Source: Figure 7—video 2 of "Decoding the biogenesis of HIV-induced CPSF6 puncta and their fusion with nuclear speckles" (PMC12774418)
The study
The authors infect human cells with HIV-1 and examine how CPSF6, a host protein that binds the viral capsid, and the nuclear speckle proteins SON and SRRM2 are organised in the nucleus, using mutants, depletion and imaging.

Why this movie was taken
To follow both proteins live instead of in fixed cells. HEK293 cells with HaloTag-tagged endogenous SRRM2 were transduced for 24 h with CPSF6-mNeonGreen, then infected with a VSV-G-pseudotyped, Env-deleted HIV-1 in nevirapine (10 µM), a reversible reverse transcriptase inhibitor. Green: CPSF6. Red: SRRM2 (TMR HaloTag ligand), marking nuclear speckles. Blue: Hoechst, nuclei. Spinning disk z-stacks (0.33 µm steps) are shown as a single 3D rendering with a perspective grid; the viewing angle differs between the first and last frames. Filming began about 9 h after infection and ran continuously for 27 min; how file frames map to real time and the grid spacing are not stated. Video 1 has the same caption.

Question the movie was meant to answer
Where are CPSF6 and SRRM2 relative to each other in the nucleus of an infected cell, and does this change over time?

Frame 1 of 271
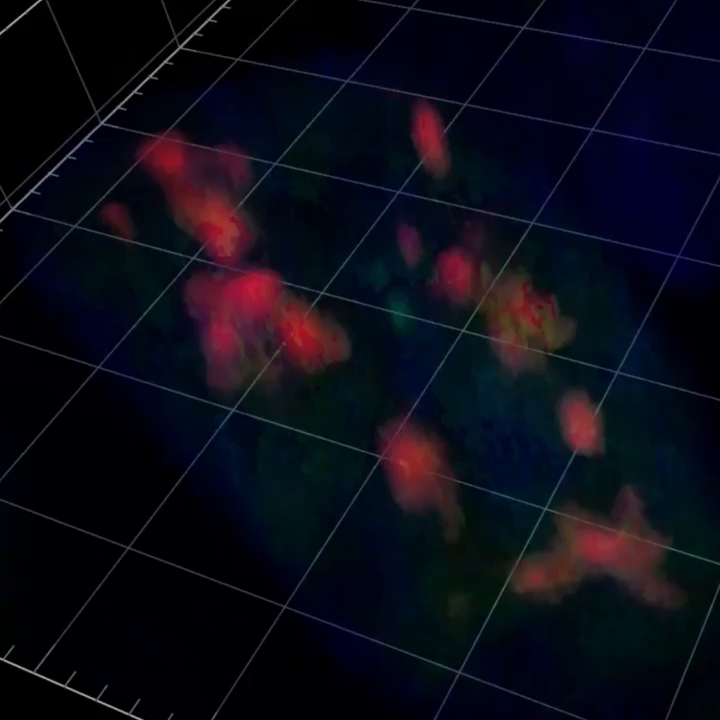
The movie follows one HEK293 nucleus holding two kinds of protein assembly. SRRM2, with SON, scaffolds nuclear speckles, the bodies between chromatin domains that concentrate splicing factors. CPSF6 belongs to the mRNA cleavage machinery that helps choose polyadenylation sites, and in uninfected cells it is mostly spread through the nucleoplasm. From other work, HIV-1 capsids entering through nuclear pores bind CPSF6 through its FG motif, and many copies gather around them into condensates that associate with speckles. Nevirapine blocks reverse transcription, so clustering here should reflect incoming capsids rather than new viral DNA. The experiment asks whether CPSF6 assemblies form apart from speckles and then meet them, or arise on them.

About 9 h after infection, SRRM2 is already condensed into roughly ten speckles, from small compact bodies to large lobed ones that may be several neighbours touching, within faintly stained chromatin. CPSF6 is weak and largely diffuse, with a small, dim focus lying between speckles and no large, bright condensate. One irregular speckle near that focus has mixed CPSF6 and SRRM2 signal, which could be true mingling or two layers overlapping in the 3D projection. Capsids are unlabelled, so whether the focus contains virus is a guess.

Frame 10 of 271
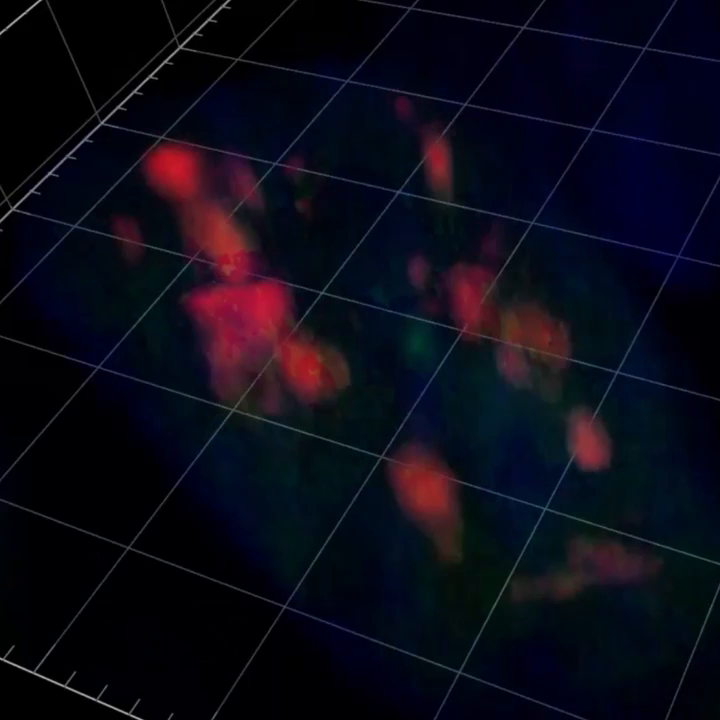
The speckles and the CPSF6 focus keep their arrangement while the whole set shifts together. The shared displacement points to the nucleus moving or the sample drifting, not to bodies travelling through chromatin. The dim CPSF6 focus shifts with its SRRM2 neighbours and stays between them, neither brightening nor joining one, so this interval shows no recruitment to a speckle.

Individual speckles do look different: one at the near end of the nucleus fades and loses a lobe, while the one at the opposite end looks rounder and brighter, and tiny SRRM2 bodies appear at the far side. Speckles can exchange protein and change shape within minutes, but loss at one end and gain at the other would also follow if the nucleus tilted or shifted within the imaged depth, which I think is likelier. The change comes as one step, so its speed cannot be read. The mixed speckle now shows less CPSF6, which weakens the case for a stable CPSF6 assembly there.

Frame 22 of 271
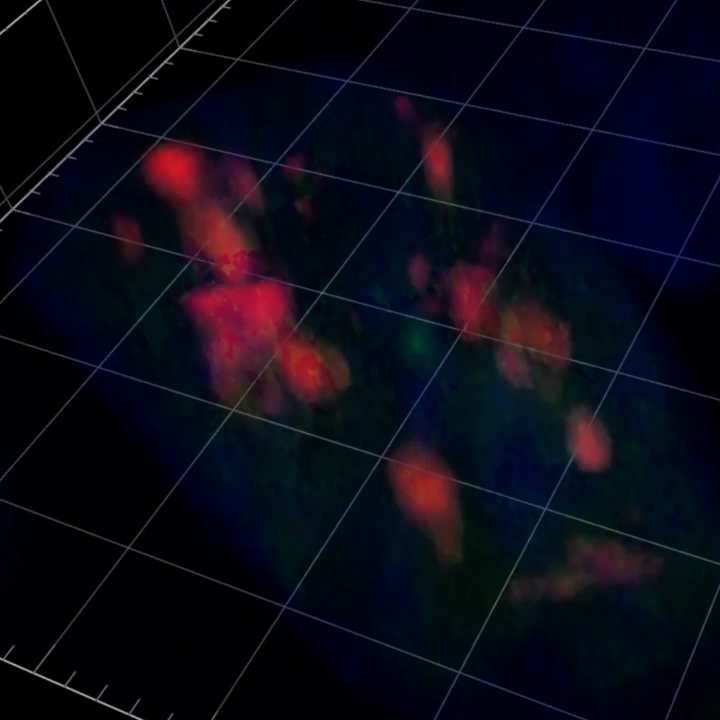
Neither protein visibly reorganises here: every SRRM2 speckle keeps its outline, lobes and neighbours, and the dim CPSF6 focus stays in the gap between speckles without brightening, growing or touching one. The mixed speckle beside it also holds the same weak CPSF6 signal.

The stillness is so complete, down to the finest speckle edges, that these frames probably repeat one z-stack. That would also explain why the earlier change came as a single step. The interval may therefore span little or no biological time, so it is not evidence that the speckles are rigid or that the CPSF6 focus is anchored. What stands is the arrangement at this time point: the one discernible CPSF6 focus lies close to SRRM2 bodies but separate from them, and no bright CPSF6 condensate has appeared.

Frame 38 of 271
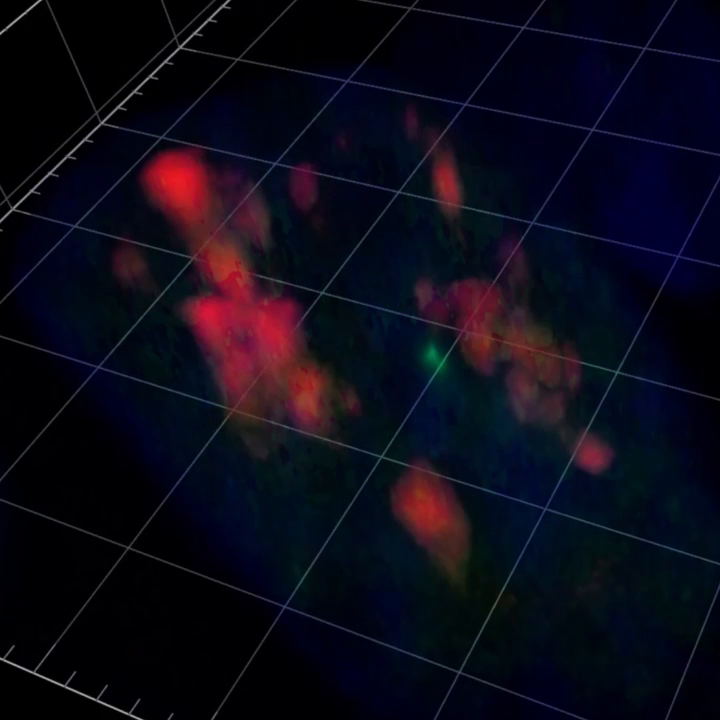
The CPSF6 focus becomes brighter and more compact while the surrounding nucleoplasmic CPSF6 stays dim, so the gain is local. Additional CPSF6 may have gathered there, as expected if a capsid at its core recruits more copies, but a better-sampled focal depth could give the same result. The focus remains in the gap beside the lobed SRRM2 cluster, separate from it in this view. Its displacement is roughly shared by the speckles, so there is no clear sign that it is travelling to one.

SRRM2 bodies also change: the faint elongated one at the near end of the nucleus disappears, a small far-side one grows, and the lobed cluster beside the focus spreads and dims. Real remodelling is possible, but near-end loss with far-side gain again fits the nucleus tilting or shifting in depth, which weakens the focus's brightening as proof of recruitment. Everything changes in one step, then holds, supporting the idea that each z-stack is repeated over many frames.

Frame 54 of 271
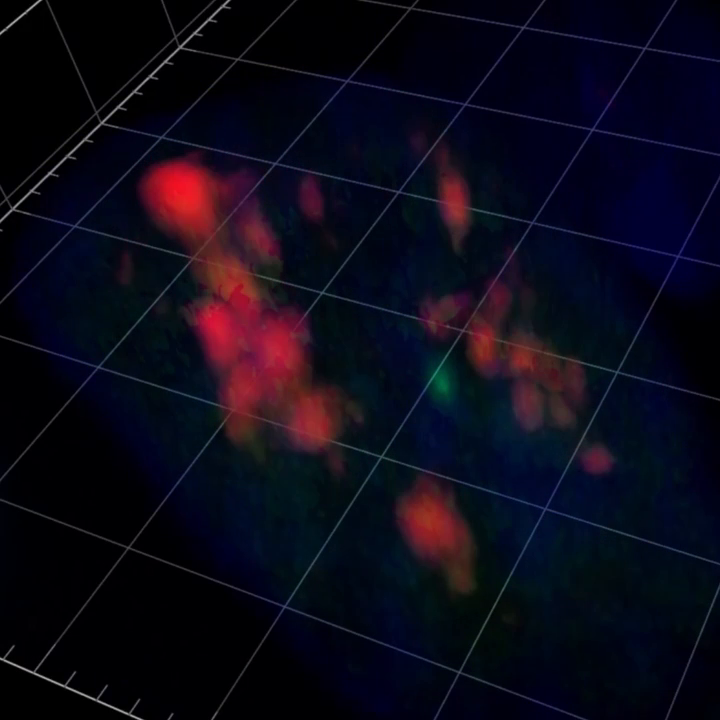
The CPSF6 focus stays separate from the speckles and spreads into a more diffuse, elongated patch. Its peak drops by about a tenth while its area grows, and its summed signal does not fall, so CPSF6 is more probably rearranging within the assembly, or being sampled differently in depth, than leaving it. The surrounding nucleoplasmic CPSF6 fades slightly, probably by bleaching, so a level signal neither extends nor undoes the recruitment suggested in the last note. The focus shifts in the same direction as the speckles but somewhat farther, which slightly widens its gap from the nearest lobed SRRM2 cluster. This could be short-range, chromatin-confined jiggling; one step cannot establish directed travel, and it is not an approach to that cluster.

SRRM2 stays in the same main bodies. The largest assembly now resolves into several rounded lobes and the cluster beside the focus looks more broken up, consistent with neighbouring speckles touching and shifting. No lobe clearly detaches, and everything changes in one step, so partial reshaping and altered depth sampling remain hard to separate.

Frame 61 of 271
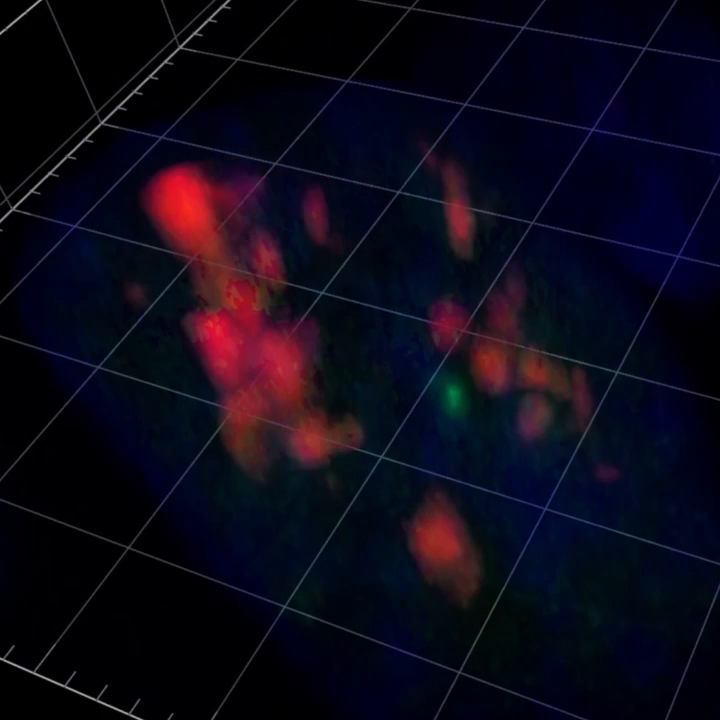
The CPSF6 focus stays a separate body between speckles, now compact with a brighter peak again, while its summed signal stays about level. A peak that rises and falls at a near-constant total suits a small assembly changing shape around a steady content, or uneven focal sampling, better than progressive recruitment. The focus moves mostly with its SRRM2 neighbours. Its small extra displacement narrows the gap to the nearest lobed cluster slightly, partly undoing the earlier widening. Back-and-forth movement of this kind is what chromatin-confined jiggling would give, and it weakens the idea of directed travel either away from or toward a speckle.

SRRM2 holds its main bodies but changes their edges. The small mixed speckle beside the focus becomes rounder and mostly SRRM2, so its CPSF6 signal is not a lasting feature. The adjacent cluster resolves into more distinct lobes, the largest assembly shows a clearer side lobe, and a small body beyond the cluster shrinks and dims. Speckle remodelling could do this, but the single-step change leaves altered depth sampling possible.

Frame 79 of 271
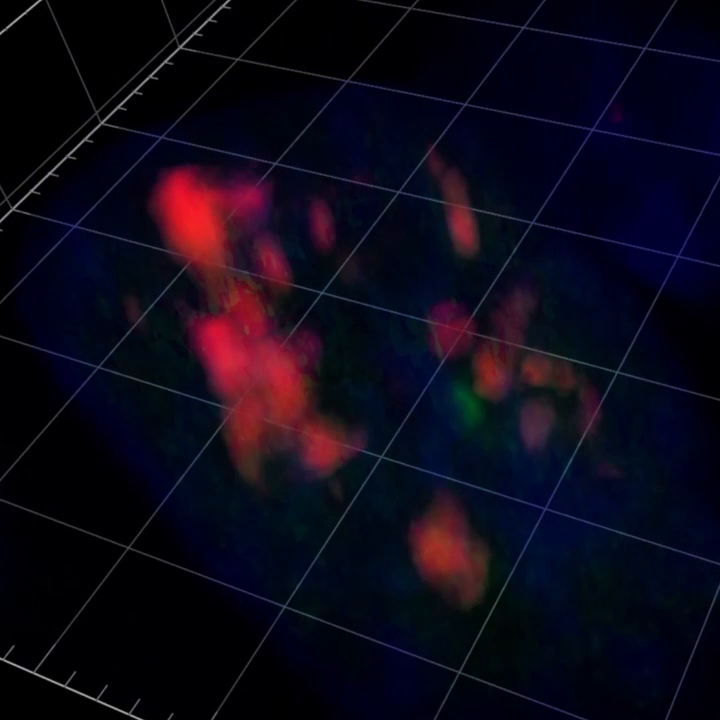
The CPSF6 focus now comes up against the nearest SRRM2 lobe, its closest approach so far, as its peak dims by about a third and it spreads into an elongated patch. It moves toward the lobed cluster while the speckles around it shift much less, so the gap almost closes in this view and drift of the nucleus does not account for most of it. This could be an early contact with a speckle, but the focus has already drifted both ways, and one step within that jiggling does not show capture. Its edge may also only overlap the lobe in projection. The patch covers nearly twice the area and its total signal falls far less than its peak, if at all, so this is mainly spreading, without CPSF6 build-up or clear loss. CPSF6 does not visibly spread into the speckle.

SRRM2 keeps its main bodies. Lobes of the largest assembly blend into a smoother mass, a side lobe by the brightest speckle strengthens, and the rounded speckle beside the focus enlarges slightly. Touching speckles could be partly coalescing, though softer depth sampling would blur lobes and focus alike. Everything holds still, then changes in a single step, so its speed remains unknown.

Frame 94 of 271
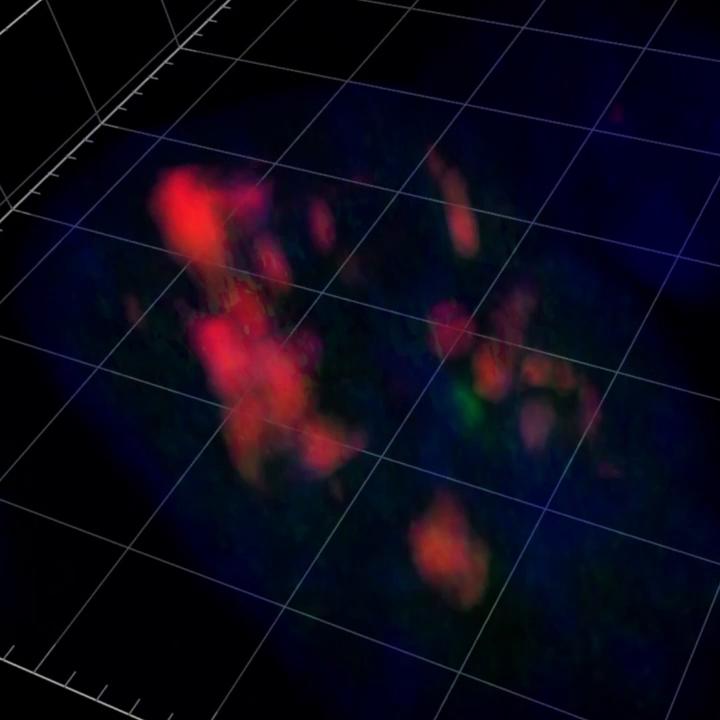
Neither CPSF6 nor SRRM2 visibly reorganises in this interval. The CPSF6 focus stays dim, elongated and up against the nearest SRRM2 lobe, neither spreading into it nor pulling away, and every speckle keeps its lobes and neighbours.

This should not be read as a stable contact. The speckles match down to their finest edges, so the same z-stack is probably being held, and little or no biological time may have passed. The closest approach therefore still rests on a single time point. If CPSF6 is being captured at the speckle surface, the focus should keep this position relative to the lobe when the nucleus next changes; if it is only jiggling within chromatin, or overlapping the lobe in projection, the gap should reopen.

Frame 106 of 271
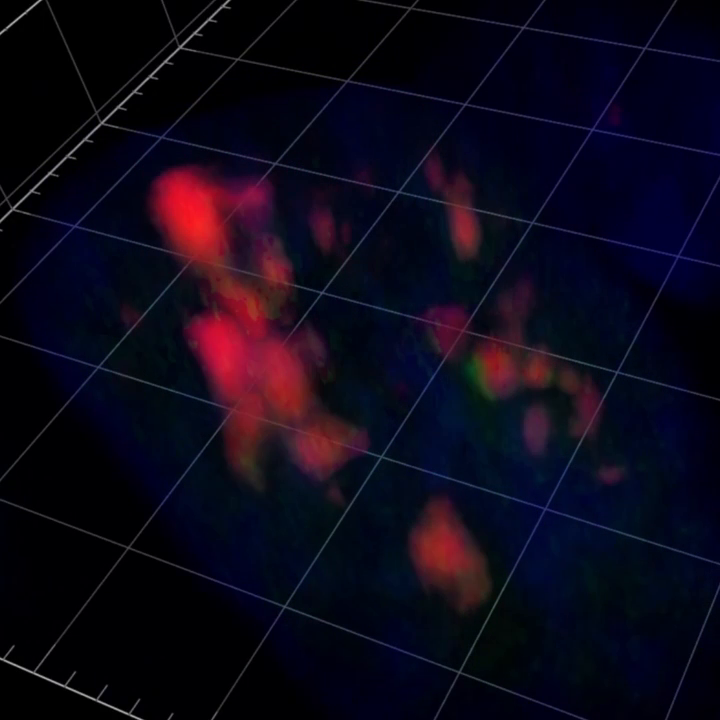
The CPSF6 focus now lies directly against the SRRM2 lobe, wrapping one flank as a crescent with a thin mixed border, while the lobe's core stays mostly SRRM2. The gap did not reopen, as free jiggling might have allowed, but closed. Unlike most earlier shifts, the focus moves while the neighbouring speckles stay nearly in place, so drift of the nucleus cannot explain the approach. This is the best evidence so far that CPSF6 assembled apart from a speckle and then met it. Docking through CPSF6 or capsid-bound contacts is probable but unproven: the move is one step, a random hop could produce it, and overlap in depth could mimic contact.

The contacted lobe looks rounder and brighter, perhaps from local SRRM2 rearrangement. However, the rounded speckle nearby becomes angular and dimmer, and the largest assembly separates into clearer lobes, so reshaping or uneven depth sampling is not confined to the contact. Persistence across later changes would distinguish attachment from a passing encounter.

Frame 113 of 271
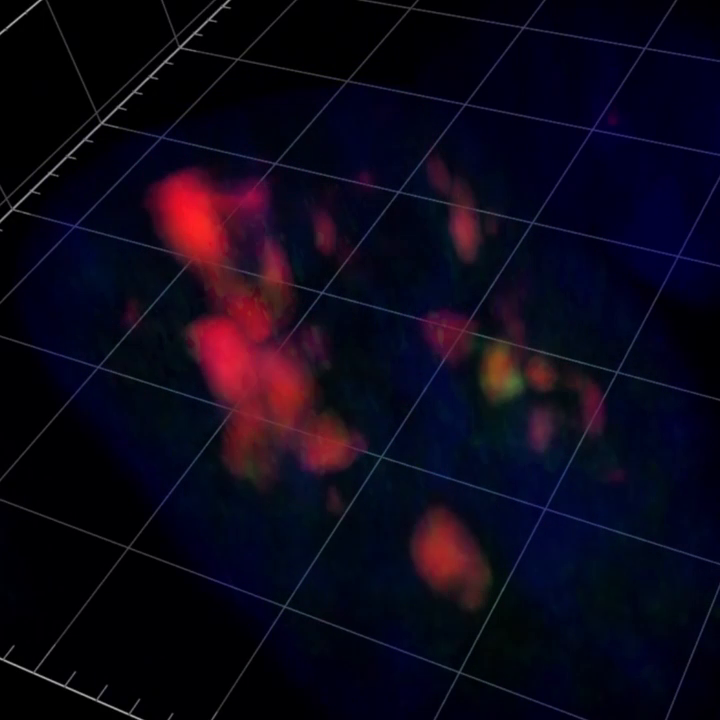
CPSF6 now overlaps the SRRM2 lobe it had only flanked: the crescent on one side is gone, most of the lobe carries both signals, and a CPSF6-rich patch protrudes from the opposite side. The encounter has therefore lasted through a further change, which favours attachment over a glancing hop. Neighbouring speckles barely move, so a shift of the whole nucleus cannot explain this. CPSF6 may be entering the speckle and mixing with its scaffold, or the assembly may be rolling around the surface and lying above or below the lobe in this projection. The surviving CPSF6-rich side favours incomplete mixing or surface contact over full fusion, but passage across the lobe remains possible.

SRRM2 signal in the contacted lobe stays almost unchanged while the CPSF6 signal there more than doubles, so CPSF6 is not visibly displacing the scaffold. The CPSF6 rise may be recruitment or a part of the assembly that was hidden before. Speckles far from the contact also change, with the largest assembly's outer lobe rounding up, so not all reshaping comes from CPSF6. Everything again changes in one step.

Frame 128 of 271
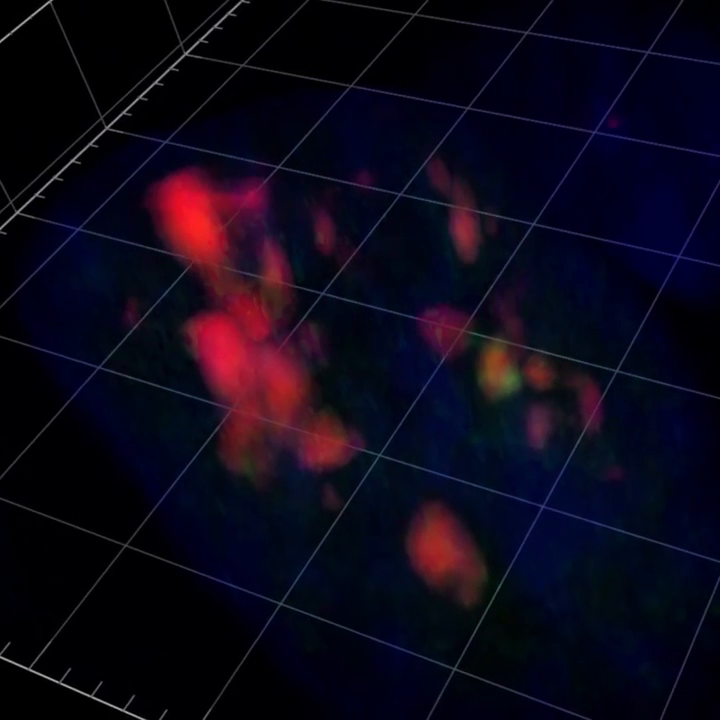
Neither CPSF6 nor SRRM2 visibly reorganises here. The CPSF6-rich patch still protrudes from the same side of the contacted SRRM2 lobe, most of the lobe still carries both signals, and every other speckle keeps its lobes and neighbours. The small, gradual displacement, which begins late in the interval and is shared with the reference grid, comes from the viewpoint turning, so it is not movement of the nucleus or its bodies.

Since one z-stack is probably being held, this adds no evidence that the contact lasts. The turn does give a useful test of depth. The small rounded speckle that looks adjacent slides clearly relative to the contacted lobe, so it lies at a different depth, about four lobe-widths away. CPSF6 and the contacted lobe move almost together, which puts their centres within about one lobe-width of each other. That favours real contact over chance overlap in projection, but it cannot separate CPSF6 inside the speckle from CPSF6 on its surface.

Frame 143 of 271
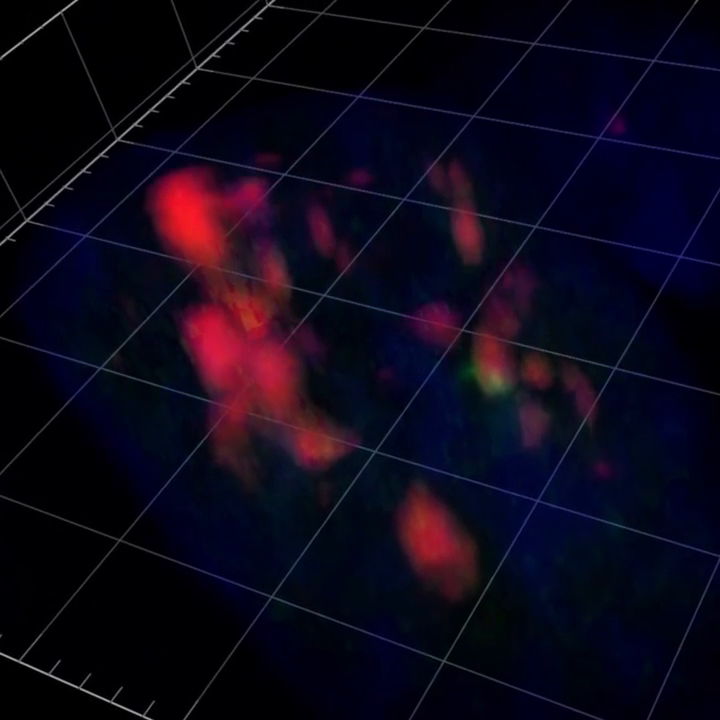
CPSF6 stays attached to the SRRM2 lobe but is now gathered as a cap on one end, with a short CPSF6 spur reaching past its edge, while the rest of the lobe returns to mostly SRRM2. The contact has survived another change, favouring docking over a chance encounter. The re-sorting also weakens my earlier suggestion that CPSF6 was entering the speckle: blended condensates would be unlikely to unmix so readily, so the previous overlap was more probably CPSF6 rolling over the surface or lying above or below the lobe. Only a thin mixed zone remains at the border, as expected if the two assemblies adhere but stay distinct.

The contacted lobe lengthens and meets a fainter SRRM2 body beyond it, perhaps joining it. Speckles away from CPSF6 change too: the isolated one becomes angular and the largest assembly's outer lobe tapers, so reshaping or uneven depth sampling is general. All this comes in one step; the slower displacement afterwards is the turning viewpoint.

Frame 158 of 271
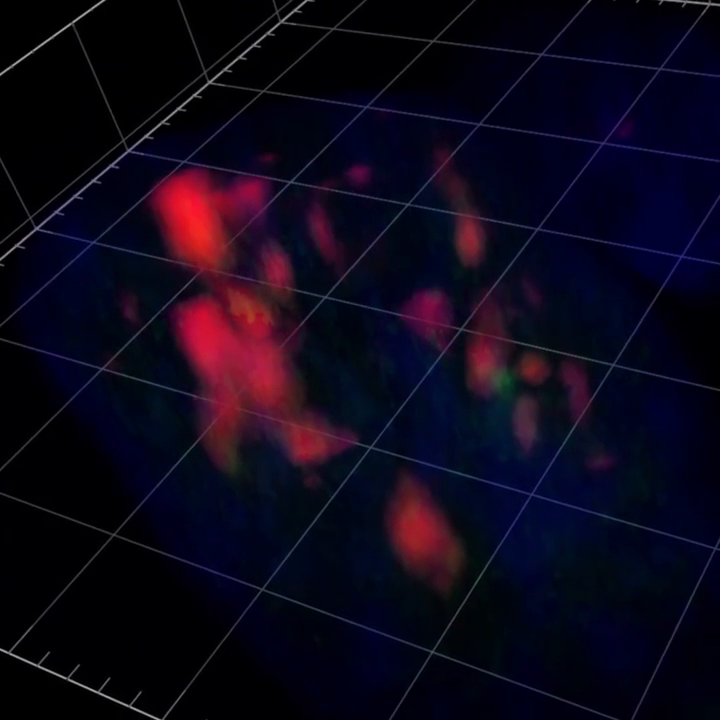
The CPSF6 focus shifts from capping the end of the SRRM2 lobe to its flank, and the spur on the opposite side is gone. In this view it seems to enter a narrow space facing the small rounded speckle on the side away from the largest assembly, but as the viewpoint turns that speckle slides well relative to CPSF6 and so lies much deeper, several lobe-widths away. The only likely neighbour is the lobe, which CPSF6 still borders with much less overlap, while the lobe's tip is again mostly SRRM2. This supports two distinct assemblies over fusion. CPSF6 may be rolling around a weakly adhesive surface, or starting to slip off into surrounding chromatin, so my case for docking now looks too strong: the contact is loose. The focus also dims, again without net CPSF6 build-up, though loss of overlap or poorer depth sampling could contribute.

SRRM2 keeps its main bodies while their edges change: the largest assembly's lobes blend more smoothly, and the forked thin speckle becomes a single tapering body. Such changes away from the focus need not involve CPSF6. All this occurs in one early step; the slower displacement afterwards is the turning viewpoint.

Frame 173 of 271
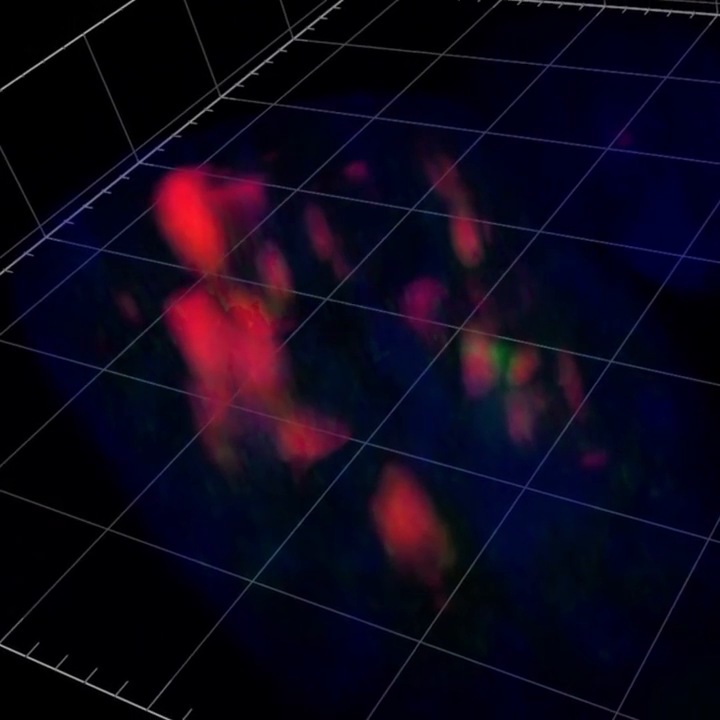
The CPSF6 focus stays at the flank of the SRRM2 lobe and brightens to well over its previous signal. In this view it sits squarely between that lobe and the small rounded speckle opposite, with mixed signal on the edges of both, as if bridging them. The turning viewpoint argues against a bridge: CPSF6 and the lobe shift almost together, whereas the rounded speckle shifts only about half as far and so lies deeper, about four lobe-widths from CPSF6. The apparent contact with it is overlap along the line of sight. CPSF6 lies within about two lobe-widths of the lobe, and CPSF6 signal extends over the lobe's end. It moves along the lobe's flank more than the speckles move, so my suggestion that it was slipping off looks wrong. Repeated repositioning nearby fits a separate assembly held loosely at one speckle's surface, or confined beside it by chromatin.

Given the earlier ups and downs, the brightening may be exchange or better depth sampling rather than net recruitment.

SRRM2 reshapes away from the focus too: the largest assembly shows a deeper cleft, and its tiny satellite is no longer separate. Everything changes in one early step; only the viewpoint turns afterwards.

